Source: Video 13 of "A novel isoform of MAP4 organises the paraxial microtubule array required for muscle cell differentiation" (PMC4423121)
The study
The authors examine how microtubules are arranged as cultured mouse C2C12 myoblasts differentiate, and test what oMAP4, a previously uncharacterised isoform of MAP4, does in cells and with purified proteins.

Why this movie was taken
It is a cell-free TIRF microscopy assay. Stabilised, biotinylated microtubule seeds (GMP-CPP, HiLyte647-labelled) are fixed to a streptavidin-coated coverslip, and pig brain tubulin mixed with X-rhodamine tubulin and GTP assembles from them into dynamic microtubules. Purified GFP-oMAP4 (80 nM, made in E. coli) is present; a companion movie shows the assay without it. Single greyscale panel, most likely the rhodamine microtubule signal; the seeds and GFP-oMAP4 do not appear to be shown as separate colours. Printed clock runs from 0 to 582 s over 292 frames (about 2 s per frame). Scale bar 10 µm.

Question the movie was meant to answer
How do microtubules growing from fixed seeds behave over time when GFP-oMAP4 is present, and what happens, if anything, when they meet one another?

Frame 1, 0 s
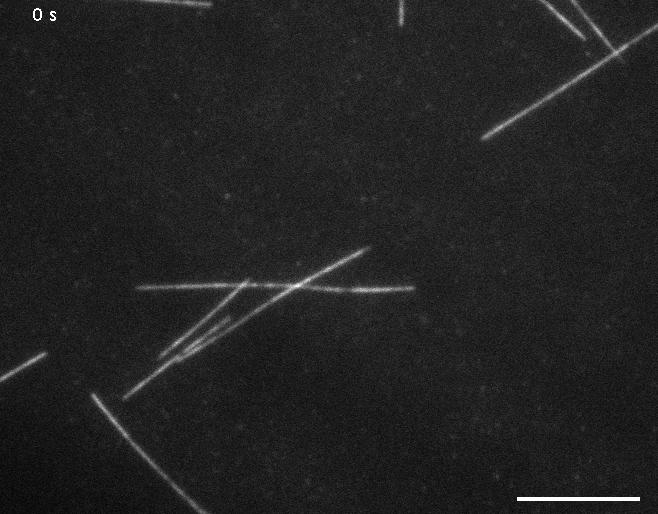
The system here is a minimal microtubule array: tubulin, GTP, anchored seeds and one added protein, with no motors or other cellular factors. GTP-tubulin dimers add to the ends of the GMP-CPP seeds, which resist depolymerisation and are held to the glass by biotin-streptavidin. The new lattice hydrolyses its GTP, so each extension can switch from growth to rapid shrinkage (catastrophe) and then regrow, with the plus end usually faster and more dynamic. Extensions are free to pivot and bend, while seeds should not be. MAP4-family proteins bind along the lattice and generally favour assembly. The test is whether GFP-oMAP4 alters these dynamics, and whether it links microtubules that meet or lets them pass.

Assembly is already well under way at clock 0. A horizontal microtubule about 22 µm long is crossed at about 30° by a long diagonal, and neither aligns with the other. The diagonal line is probably two polymers already in contact at a shallow angle. An upper one, about 18 µm long, has a free end just visible beside a lower one, and the lower one continues upward as the short, nearly parallel companion. A third, steeper microtubule ends close by. Chance seed placement or earlier linkage could have brought them together; one frame cannot say which. Most other microtubules stand apart, with open space for growth and new encounters.

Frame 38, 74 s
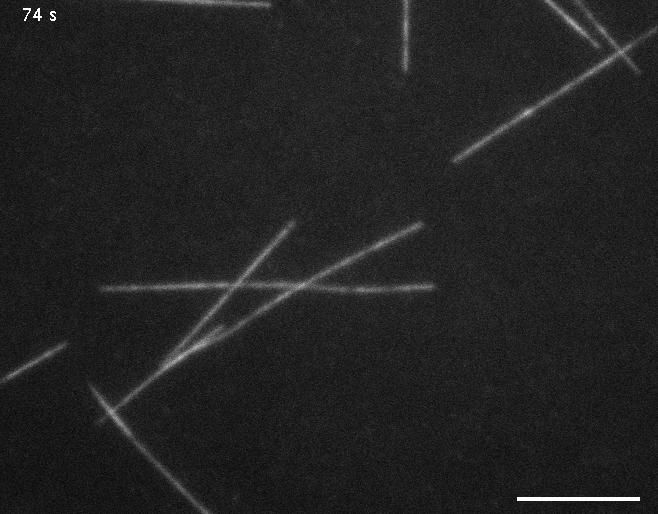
Assembly outpaces loss throughout this interval. The two ends of the long horizontal microtubule gain roughly 2.8 and 1.7 µm, consistent with faster plus-end and slower minus-end growth, while most other free ends add about 3-5 µm in 74 s. One end does fail: the short free end of the lower microtubule loses about 1.9 µm between 54 and 62 s, a brief catastrophe from which it recovers.

Growth also creates new encounters, with outcomes that differ by angle. The lower microtubule's fast tip reaches its steeply oriented neighbour at about 36 s and grows across it; other steep crossings also persist without alignment. By contrast, the lower microtubule and the upper diagonal close the narrow gap between them over about 3 µm by 60 s, and the diagonal acquires a slight bend there. The steep microtubule, which shifts and pivots as if loosely held, swings its lower end onto the same place by about 38 s and stays. This progressive closure is early zippering and favours linkage over chance seed placement, probably through GFP-oMAP4 bridging neighbouring lattices at shallow angles. Thermal bending could bring them together, but lasting contact suggests adhesion; crowding remains possible without the control.

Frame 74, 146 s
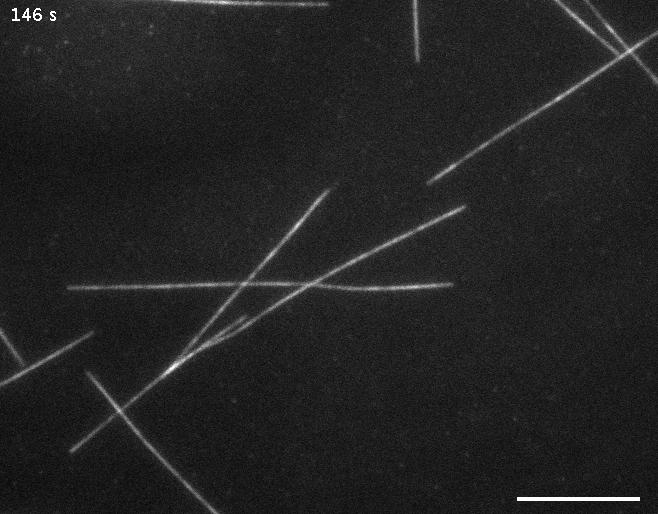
Growth still dominates, but one isolated microtubule now undergoes catastrophe. The vertical one at the upper edge pauses from about 118 s, then loses roughly 3 µm within 4 s at 132-136 s, more than 1 µm/s at its fastest, and at once starts to regrow, regaining about 0.6 µm by 146 s. Its GTP cap was probably lost. Shrinkage stopped on lattice that was assembled after clock 0, so this is rescue on dynamic lattice rather than arrest at the stable seed. GFP-oMAP4 therefore does not abolish catastrophe.

The horizontal microtubule again gains unequally, about 2.7 and 1.4 µm, supporting plus and minus ends. The two outer tips of the central diagonal both gain about 3.5 µm. That fits the fast ends of two oppositely oriented microtubules joined in the merged zone, with the lower one's slow end as the short free arm, which gains only about 2 µm.

The shallow-angle contact persists and the bend remains, consistent with a bridge holding the lattices. Established steep crossings stay unaligned. Two more tips have reached neighbours at steep angles, with outcomes still open.

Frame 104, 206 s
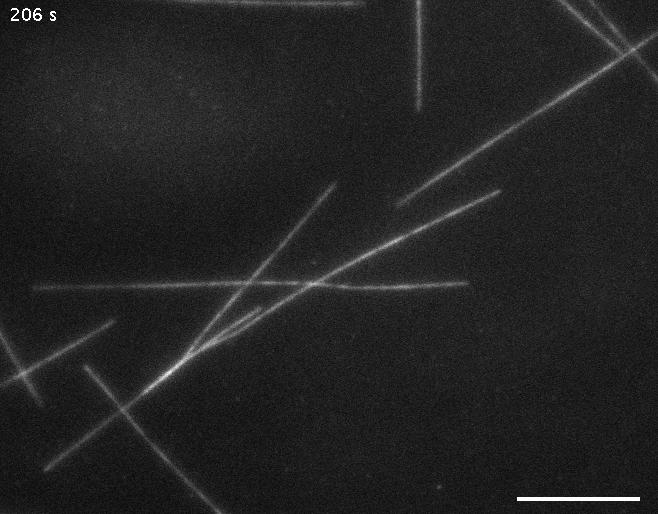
The bundle lengthens in one abrupt step. Where the steeper microtubule joins the lower one, the brighter stretch of overlapping lattices holds still until 164 s, then extends about 1.6 µm toward the lower tip within 4 s, and afterwards creeps by only about 0.2 µm to 206 s. That is far too fast for tip growth. Over the same part of the interval the steep microtubule's outer tip falls back by more than 1 µm, and it ends the interval almost where it began, while the fork moves up the bundle. Probably the steep microtubule, loosely held, slid lengthwise along its partner into a longer overlap; partial shrinkage of its outer tip together with sudden capture of its hidden end is also possible. Either way adhesion favours more overlap, which strengthens the case for GFP-oMAP4 bridging lattices at shallow angles, though the control is still needed. The short arm gains about 1.5 µm, but its free tip remains splayed.

One open encounter is resolved: the steep microtubule near the left edge passes its neighbour by about 170 s and grows on without turning. The other tip, in the upper right, shows no clear extension beyond its contact.

The microtubule that underwent catastrophe regrows steadily by about 4 µm, so its assembly-competent end recovered. Most other ends keep growing.

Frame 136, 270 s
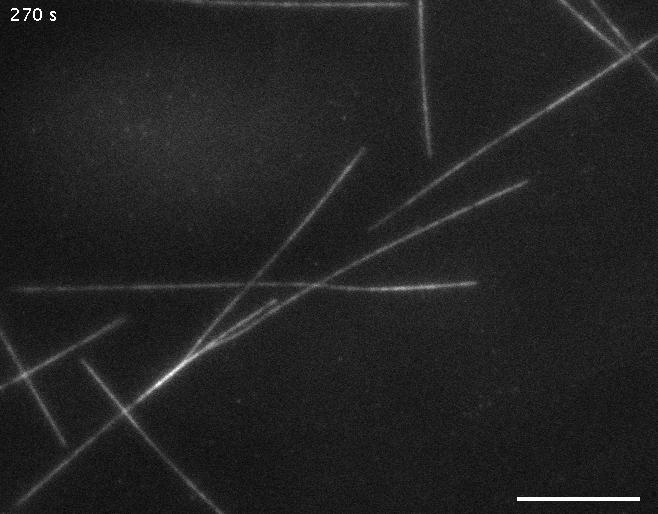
Tubulin assembly continues without visible catastrophe, and most fast-growing ends add about 3-4 µm in 64 s. The horizontal microtubule is slower, gaining about 1.7 and 0.9 µm at its two ends. The lower microtubule's fast tip and the diagonal's upper tip gain about 3.6 and 2.4 µm, still compatible with two oppositely oriented microtubules joined in the bundle.

The bundle holds. Its overlapping stretch extends by only about 0.4 µm, a pace typical of a slow end growing along a neighbour. The steep microtubule now bows slightly toward its partners just above the fork. Adhesion between lattices, probably through GFP-oMAP4 bridges, could pull this flexible polymer into line against its stiffness; thermal bending remains possible for so small a shift. The short arm adds about 1.3 µm but its tip stays separate. Steep crossings remain unaligned.

Growth is setting up new tests: the upper-right microtubule's tip is closing on the long diagonal at roughly 10°, now under 2 µm away, while the two upper-edge microtubules approach at nearly a right angle.

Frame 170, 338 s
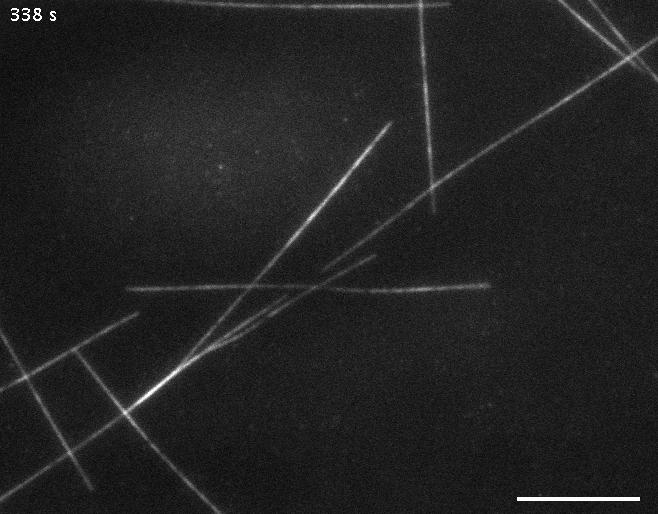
Two long microtubules undergo catastrophe and are then rescued. The left end of the horizontal one loses about 12 µm in only 10 s, from 278 to 288 s, then regrows about 3 µm by 338 s; its other end gains only about 1 µm, fitting plus- and minus-end dynamics. The diagonal's upper end loses roughly 15 µm between about 302 and 324 s, and has just begun to extend. Shrinkage averages about 1.2 µm/s in the first and 0.7 µm/s in the second, with bursts near 2 µm/s, ten or more times the regrowth rate, as expected after GTP-cap loss. Both stop with long polymer remaining, so GFP-oMAP4 may promote rescue. A stable seed could also have halted them, since neither stops clearly beyond where its tip stood at clock 0.

The bundle survives because the diagonal's shrinkage stops short of it; its overlapping stretch lengthens by about 1 µm toward the steep crossing below, continuing growth along a neighbour.

Steep encounters mostly end in crossing: the two upper-edge microtubules cross, and the vertical one grows about 2 µm past the upper-right microtubule. A lower-left microtubule instead reaches its neighbour end-on by about 310 s and stalls there. The upper-right microtubule's shallow approach to the diagonal has narrowed below 1 µm without joining.

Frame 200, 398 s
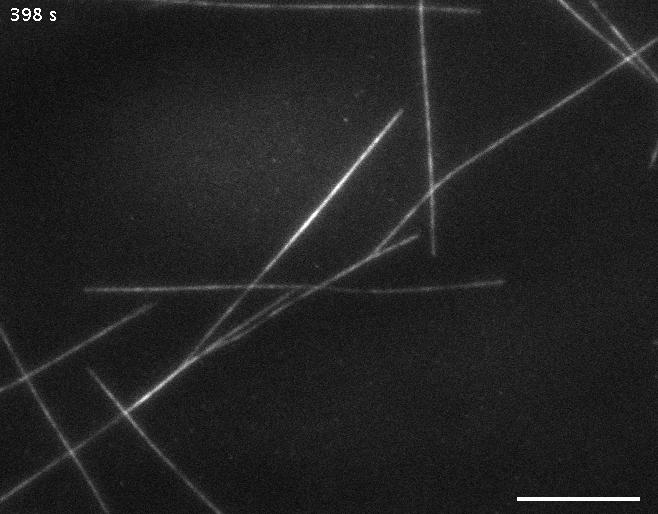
The array now gains a second bundle. The upper-right microtubule's tip, growing down toward the diagonal, meets that polymer's side at a shallow angle, under 10°, by about 380 s. Contact is made near the crossing with the horizontal, some 8 µm behind the diagonal's rescued tip, which has grown past the other way. Between 390 and 398 s the gap abruptly closes over roughly 5 µm, leaving a fork just short of the diagonal's tip, while the upper-right microtubule bends near its crossing with the vertical one. This is rapid zippering, faster than tip growth could extend the contact. Adhesion, probably GFP-oMAP4 bridges, seems to capture thermally fluctuating lattices and hold them against bending stiffness. If both tips are plus ends, the pair is antiparallel, though polarity is not labelled.

The vertical microtubule extends 3.5 µm without aligning, so angle still appears decisive. By contrast, the lower-left microtubule, which had stalled end-on against its neighbour, loses nearly 3 µm within about 2 s at 348-350 s, then regrows: that contact did not prevent catastrophe. The diagonal and horizontal's rescued ends keep growing, by about 3.8 and 3.4 µm.

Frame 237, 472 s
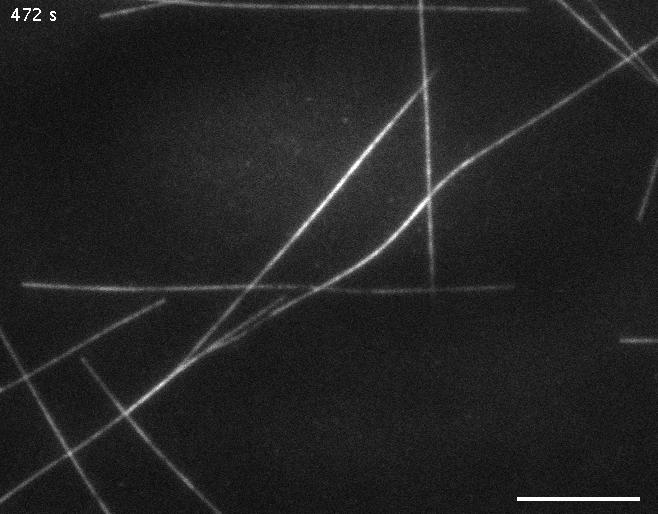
The second bundle completes its zippering. After a pause, the fork closes between 402 and 406 s: the free tip of the diagonal is pulled onto the upper-right microtubule, and the joined polymers bend into a smooth S that persists to 472 s. The diagonal then seems to keep assembling along its neighbour, since the brighter overlap creeps up toward the crossing with the vertical microtubule. Bundling thus redirects growth: the tip turns from its earlier straight course. GFP-oMAP4 bridges would supply the adhesion that pays for this bending, though protein binding is not visible here.

Steep encounters again end differently. The steep microtubule reaches the vertical one by about 448 s and projects slightly past it at 472 s, while the vertical one meets the horizontal at about 460 s and is just crossing it. Neither turns, so contact alone is not enough.

Dynamic instability continues inside the first bundle's group. The lower microtubule's short free end, which has grown up to the horizontal, abruptly loses about 2 µm at about 430 s and then regrows, so its bundled neighbours do not protect an unbundled tip. The horizontal's rescued end adds about 5 µm and its other end only 0.9 µm or less, keeping the plus/minus asymmetry.

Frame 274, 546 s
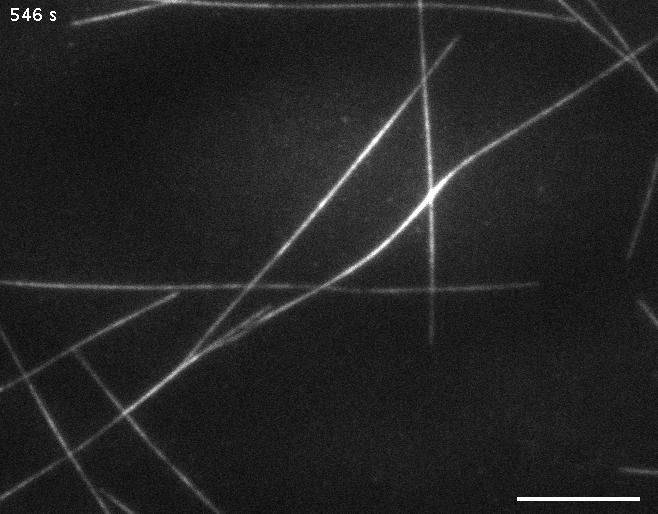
Tubulin assembly now lengthens the overlap in the second bundle. The brighter stretch advances about 2.5 µm past the vertical microtubule by 546 s, gradually, at roughly tip-growth speed, so the captured diagonal is probably elongating along the upper-right microtubule. Both polymers keep their S-shaped curve, suggesting that adhesion, probably GFP-oMAP4 bridges, sustains the bend.

Steep crossings stay unaligned: the vertical microtubule grows nearly 4 µm, well past the horizontal, and the steep one about 3 µm beyond the vertical. The lower-left microtubule regains end-on contact with its neighbour by about 500 s, then stops again, perhaps because the neighbour blocks its tip. The upper-edge microtubule has just reached one at the upper right at an intermediate angle, roughly 30°, with its outcome open.

Disassembly persists locally. The short free arm of the first bundle loses about 1.3 µm at about 540 s, and a short microtubule at the right edge disappears between 514 and 522 s, probably by catastrophe, though detachment is possible.

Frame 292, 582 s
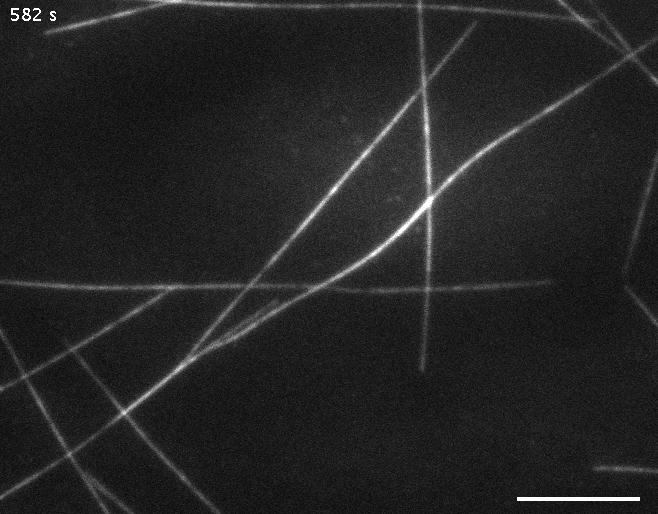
Catastrophe now strikes inside the second bundle. The brighter overlap beyond the vertical microtubule persists until about 578 s, then retreats roughly 2.5 µm to that crossing by 582 s, about 0.6 µm/s. Bundling therefore does not prevent GTP-cap loss, if this is the captured diagonal's end depolymerising along its partner. The upper-right microtubule's bend also relaxes into a straighter course there, as expected if the bend was held by the lost partner. The remaining overlap stays joined, probably by GFP-oMAP4. The movie ends before rescue could be seen.

The roughly 30° encounter at the upper right gives a mixed result. From about 556 to 578 s the upper-edge microtubule's tip bends to lie along its neighbour for about 1 µm, then springs free and projects across it. Adhesion may act at this angle too, but too weakly to hold the bend. The lower-left microtubule stalled end-on now passes its neighbour, with a faint tip beyond it from about 560 s, so blockage only delayed crossing.

Elsewhere assembly continues: the vertical and steep microtubules add about 2 µm each beyond their crossings, and the short arm regrows slightly. A tip at the lower left has been touching a neighbour at about 20° since roughly 550 s, outcome unresolved. Overall, the shallowest contacts bundled and steeper ones crossed; attributing this to oMAP4 needs the control.

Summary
Anchored seeds template GTP-tubulin assembly. Extensions grow, occasionally lose their GTP cap and shrink, and bind to neighbours they meet at small angles. Fast ends advanced about 3-4 µm per minute for most of the movie, turning sparse microtubules (0 s) into a crossing network (582 s). Catastrophe persisted: an upper-edge microtubule lost about 3 µm at 132-136 s, and two long ones lost about 12 µm (278-288 s) and 15 µm (302-324 s); all regrew. In the central group, two nearly parallel, probably oppositely oriented microtubules and a steeper third closed into a bundle by about 60 s. Its overlap jumped 1.6 µm at 164-168 s, then crept on and persisted. A second bundle began when a growing tip met another microtubule's side near 380 s. It zippered over roughly 5 µm at 390-398 s, closed fully into an S by 406 s and lengthened for over two minutes. Part of its overlap was then lost at 578-582 s. GFP-oMAP4 probably supplies the adhesion, but it is not visible here.

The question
With GFP-oMAP4 present, microtubules grow persistently, sometimes shrink and regrow, and meet with angle-dependent outcomes. At about 10° or less they zipper into lasting bundles (by 60 s; 380-406 s). At steep angles they cross and keep their course (36, 170, 338, 472 s), sometimes after stalling end-on (310-348 s and 500-556 s). One meeting at about 30° gave brief alignment for some 20 s, then crossing (556-580 s).

In the companion movie without oMAP4, ends also grow at about 3 µm per minute and undergo catastrophe and rescue (one lost about 2.6 µm near 406 s and regrew). Two microtubules there met almost parallel and ran side by side for many µm. Their tips touched and passed, but a gap of about 0.7 µm stayed open along part of them for over 200 s, without sudden closure or a new bend. This supports oMAP4 as the cause of zippering. It is still one field per condition with few shallow meetings, and it does not show that growth or rescue depends on oMAP4.

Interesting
1. In the first bundle, the two long polymers grow fast at opposite outer ends, and the lower one's other end grows slowly. The second bundle joined tips that had grown past each other. oMAP4 may therefore join antiparallel microtubules. Confidence is moderate for opposed growth and low for polarity. Test with polarity-marked seeds or a plus-end-directed kinesin.

2. The second bundle's overlap retreated at about 0.6 µm/s, while free ends shrank at 0.7-1.2 µm/s on average with bursts near 2 µm/s, and its partner's bend relaxed. Cross-links may hold bent lattices without preventing catastrophe; whether they slow shrinkage rests on one event. For comparison, the plant cross-linkers MAP65-1/4 raise rescue in bundles without changing shortening rate (PMC3578873). Test with two tubulin colours and many bundled and single ends.

3. The upper-edge microtubule was rescued on lattice assembled after 0 s, so a seed did not stop it. The two largest shrinkages ended near or inside their starting lengths, where a seed could have. Confidence is high for rescue in the first and low for the others. The control also shows rescue, so any oMAP4 effect needs counting. Test by overlaying the seed and GFP channels on kymographs, across oMAP4 doses.

